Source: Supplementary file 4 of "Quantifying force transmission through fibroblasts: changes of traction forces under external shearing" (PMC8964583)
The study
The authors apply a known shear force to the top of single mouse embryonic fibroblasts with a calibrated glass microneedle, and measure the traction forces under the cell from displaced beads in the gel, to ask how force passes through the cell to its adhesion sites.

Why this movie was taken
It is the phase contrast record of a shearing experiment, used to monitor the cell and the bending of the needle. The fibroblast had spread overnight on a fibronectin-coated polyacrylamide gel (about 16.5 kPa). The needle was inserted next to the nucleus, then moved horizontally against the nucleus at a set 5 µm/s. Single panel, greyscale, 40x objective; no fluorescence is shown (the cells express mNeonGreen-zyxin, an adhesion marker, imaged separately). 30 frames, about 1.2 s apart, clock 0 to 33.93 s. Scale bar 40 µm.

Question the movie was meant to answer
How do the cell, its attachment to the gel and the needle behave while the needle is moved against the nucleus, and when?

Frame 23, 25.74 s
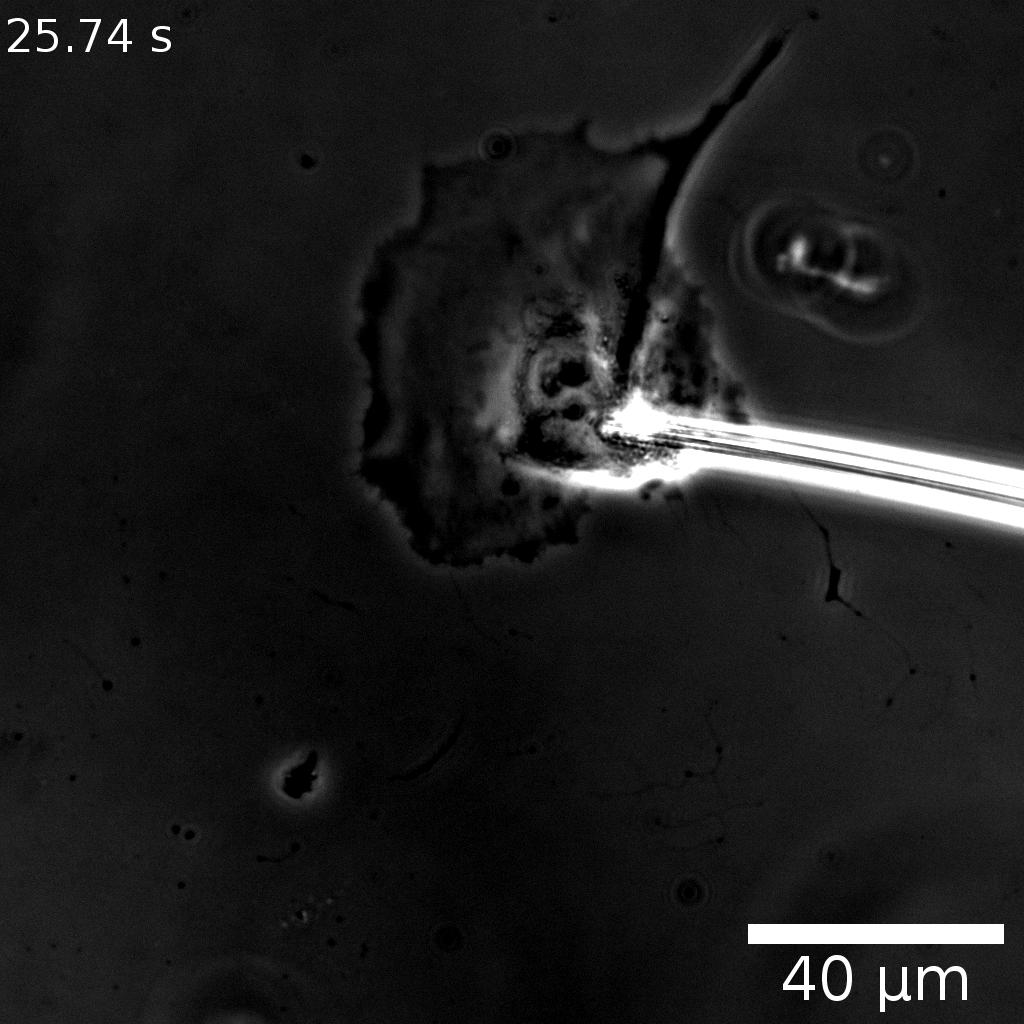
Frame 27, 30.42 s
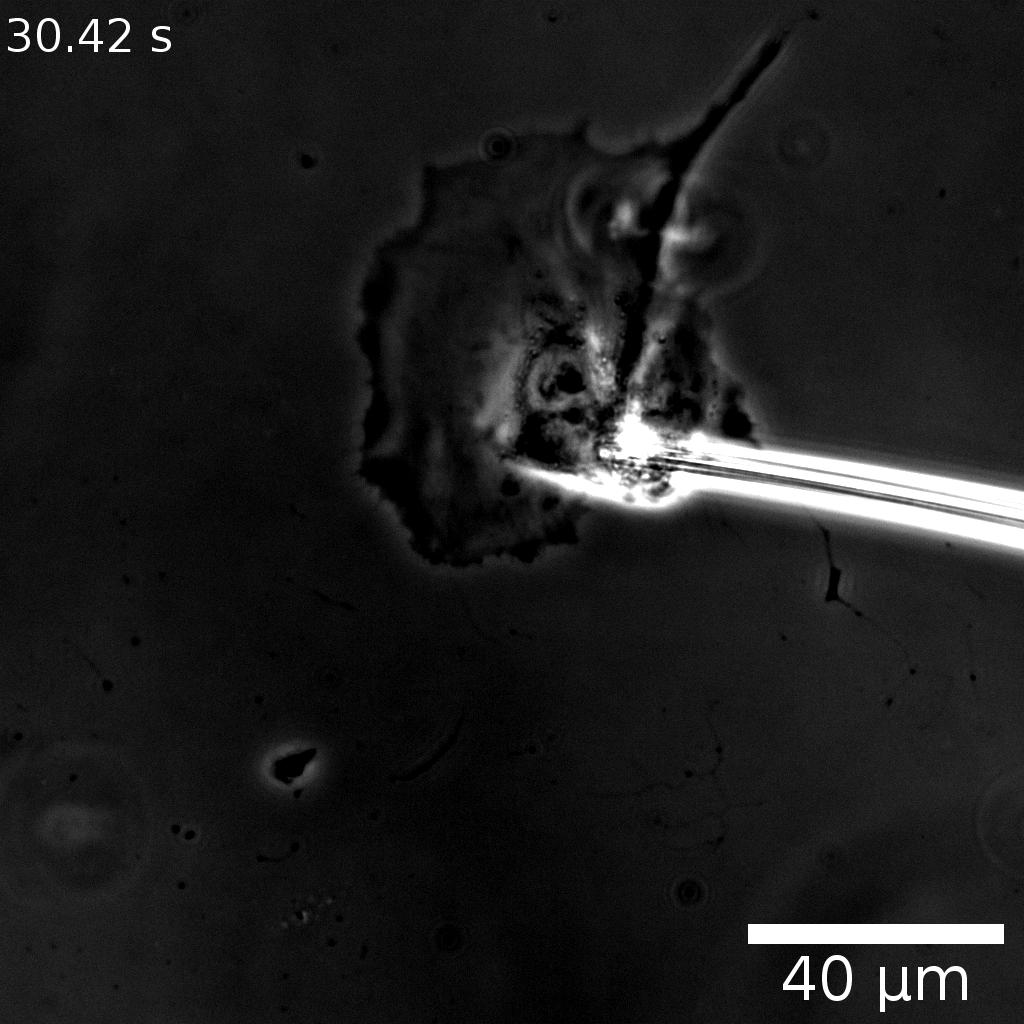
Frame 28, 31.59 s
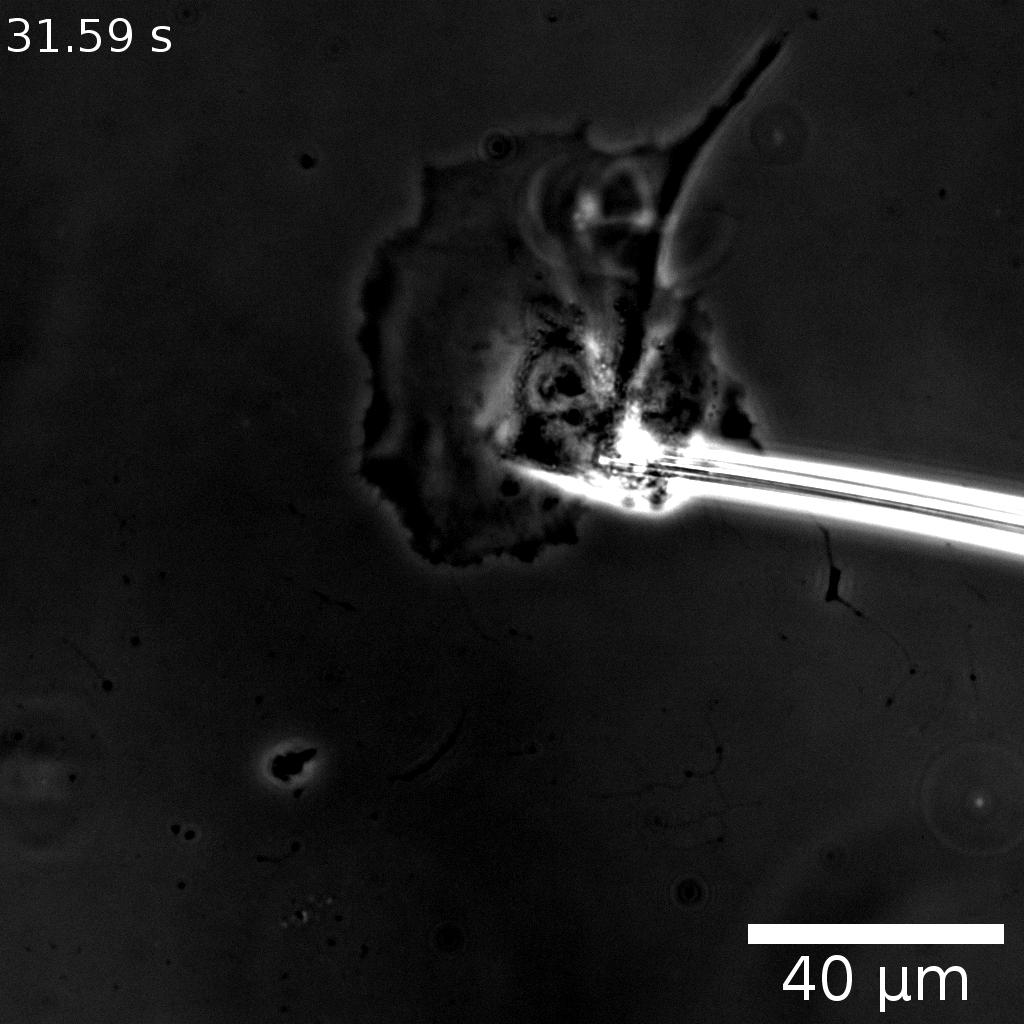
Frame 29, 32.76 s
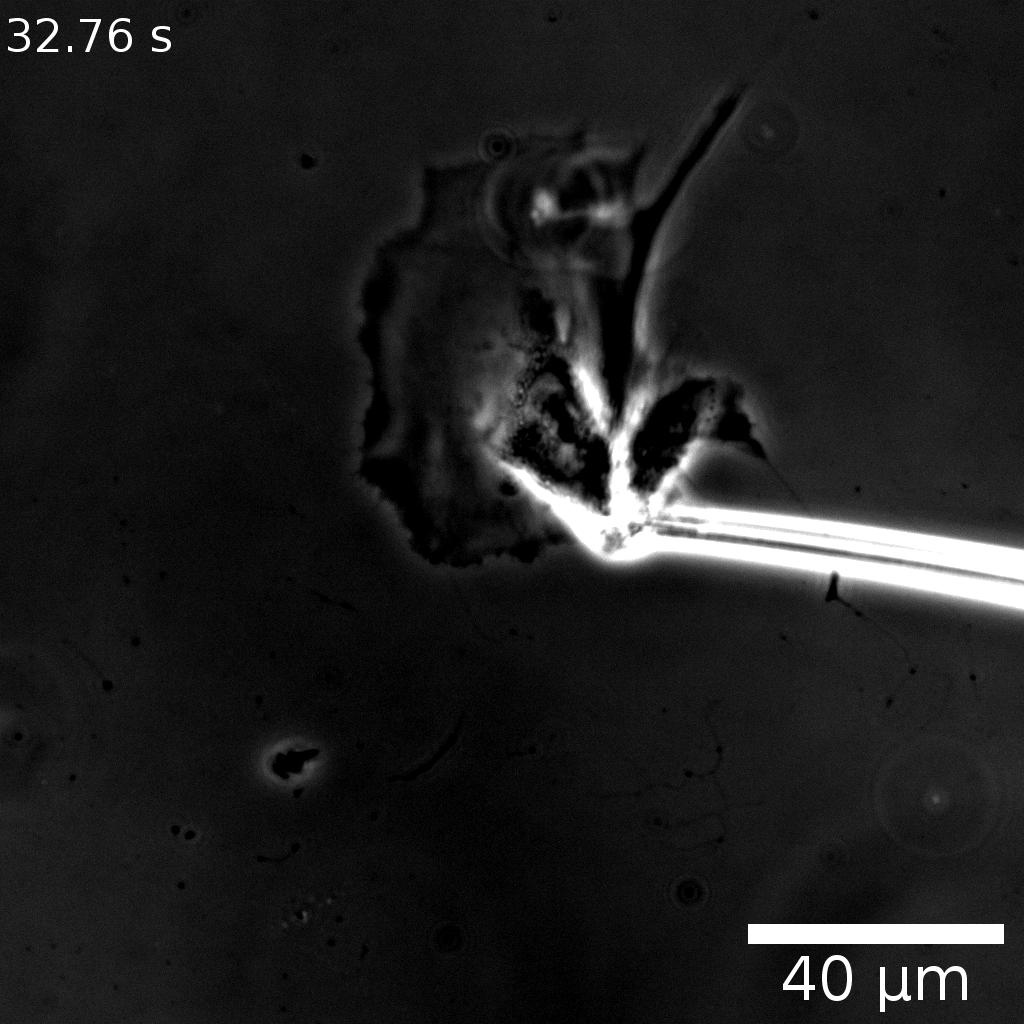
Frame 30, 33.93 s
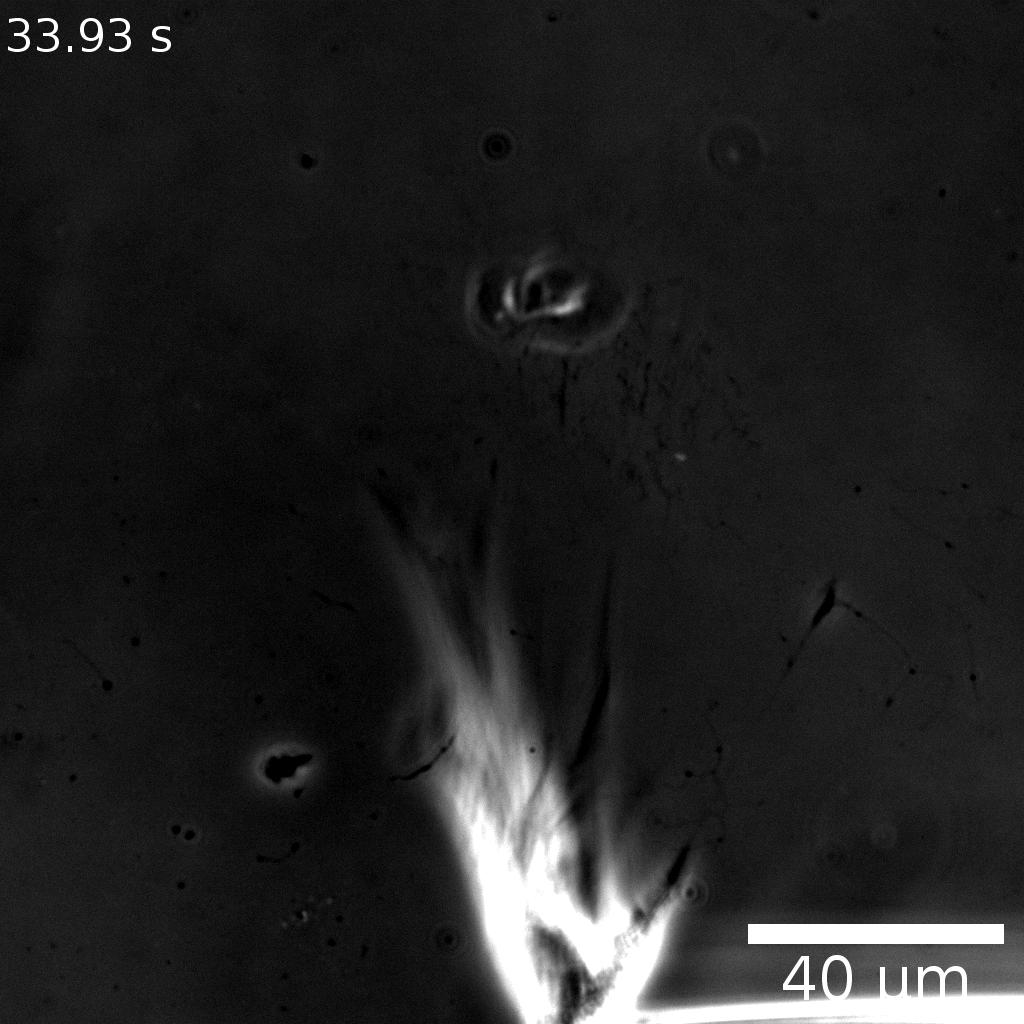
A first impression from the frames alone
Two failure styles in one cell: the process creeps before letting go, the lamella gives no visible warning. Seen: the process end creeps to about 1 µm from its start before 32.76 s, whereas the far lamella margin stays within about 0.1 µm even in that frame and is gone one frame later. Known: peeling loads concentrate at the edge nearest the line of force, and clusters of bonds can fail in cascade once load per bond rises. Inference: the process probably fails by progressive bond loss or slip, while the lamella fails by sudden overload. If so, edge movement of the first site could predict whole-cell detachment several seconds ahead, while the lamella edge could not.

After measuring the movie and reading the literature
Stretched cell arm slips before the cell detaches
As a needle drags one fibroblast, its long arm creeps about one micrometre before letting go, but parts of the flat far edge begin a smaller creep even earlier, and flat edges in two other cells also move well before release, so the idea of two failure styles does not hold.

The tests that would settle the mechanism, zyxin and bead movies of this cell during the pull, are not supplied. The test that could be run on the main contrast came out against it. In this cell all five well-fitted lamella sites change pace at 15-19 s, before the process end does at 24 s. Their creep is small: 0.14-0.16 µm at two sites and 0.42-0.55 µm at three. So the lamella does move ahead of failure, just less.

What stands is the process itself. Its end creeps 0.34 µm by frame 20 and 0.98 µm by frame 28, one frame before it lets go, speeding up nearly eightfold at 24 s while needle force rises steadily. Drift is about 0.02 µm. Simple stretching of the gel is unlikely to explain most of it: a speck about 7 µm ahead of the tip stays within 0.06 µm, and the source's displacement map is dim at the process end just before rupture. In the file 1 cell, a process end moved 0.96 µm over beads that moved about 0.1 µm. Whether bound adhesions slide, some bonds break or the end merely thins is untested. The source also describes patch 1 as barely loaded before rupture, which weakens a reading of overload at the tip.

In the other two cells the contrast is absent (0 of 2). Pulled lamella margins move 2.9 µm by frame 21 (file 1) and 1.3 µm by frame 18 (file 3), with clear speeding up, before detachment. Two process ends in file 1 creep 0.98 and 0.56 µm with only mild changes of pace. Edges away from the pull hardly move. The simplest account of these three cells is position relative to the load, not kind of edge; local load at each edge was not measured here, so this is inference. Prediction of detachment from the process alone rests on one process in one cell, with margin creep preceding it.

The source already covers the main biology of this cell (Figs 7, 8). Patches 2 and 3 reach peak traction near 23-24 s and unload slowly before rupture at 32 s; lamella patches 4 and 5 gain much of their load only after that. The authors state that rupture can be extended, and that some sites lose load beforehand while others gain it until they fail. The last-frame loss of the lamella fits that load transfer. What is left as new is narrow: visible creep of one process end and its coincidence with peak traction nearby.

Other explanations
1) Purely elastic gel strain at the tip: 15-20%. For: patch 1 reaches about 75 nN in y (Fig. 7f), enough for large strain under a small patch; Fig. 8b is not zero there. Against: still speck, small bead motion in file 1/2, late change of pace under a steady load ramp.
2) Process thins or drains while adhesions stay: 30%. For: phase contrast shows an outline. Against: terminal speck moves with the end; low residual.
3) Lamella margin creep here is gel strain rather than slip: 60%. For: Fig. 8b shows about 0.2-0.3 µm gel displacement under patches 4-5 (by eye), close to the margin motion. Not testable without this cell's beads.
4) Lamella adhesions slipped beneath a still edge: 20%; untested. Against: patch 4+5 traction holds until rupture.
5) Drift, focus or compression artefact: under 3%.
6) Two structure-specific failure styles (first reader): 7%. Against: checks.
Percentages overlap and are not one exclusive set.

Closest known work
Nearest: PMC8964583, the source (opened): same cell and event; gradual unloading before rupture and transfer of load, from beads. Left as new: only the visible creep of the process end and its timing.
PMC10103301 (opened, passages): HeLa cells pulled vertically with traction imaging; phases of detachment, traction decaying after the force peak. Differs: vertical pull, no edge tracking.
PMC2925891 (opened, passages): bond-cluster theory; edge stress concentration and crack-like failure on soft matrices. Differs: model only.
PMC9240675 (abstract from search only): peeling by moving or breaking bonds; theory.
Seven searches gave nothing closer in the open-access set. Selhuber-Unkel 2010 (successive rupture), cited by the source, was not opened.

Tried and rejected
Large-window tracking: biased by the moving halo; replaced by small-window registration. Axis threshold: bad starting point, discarded. Single-window bead registration: drifted with its reference; redone as a dense map against the relaxed frame, peak 0.33 µm at the pulled side, about 0.1 µm at process ends. Camera dust checked. My own first draft said that file 1 process ends show no late break; the fit shows mild breaks, so that was withdrawn. My draft also treated the process as the earlier sign; the fit shows the margin changing pace first. Tests not possible: zyxin during the pull, beads for this cell, faster imaging.

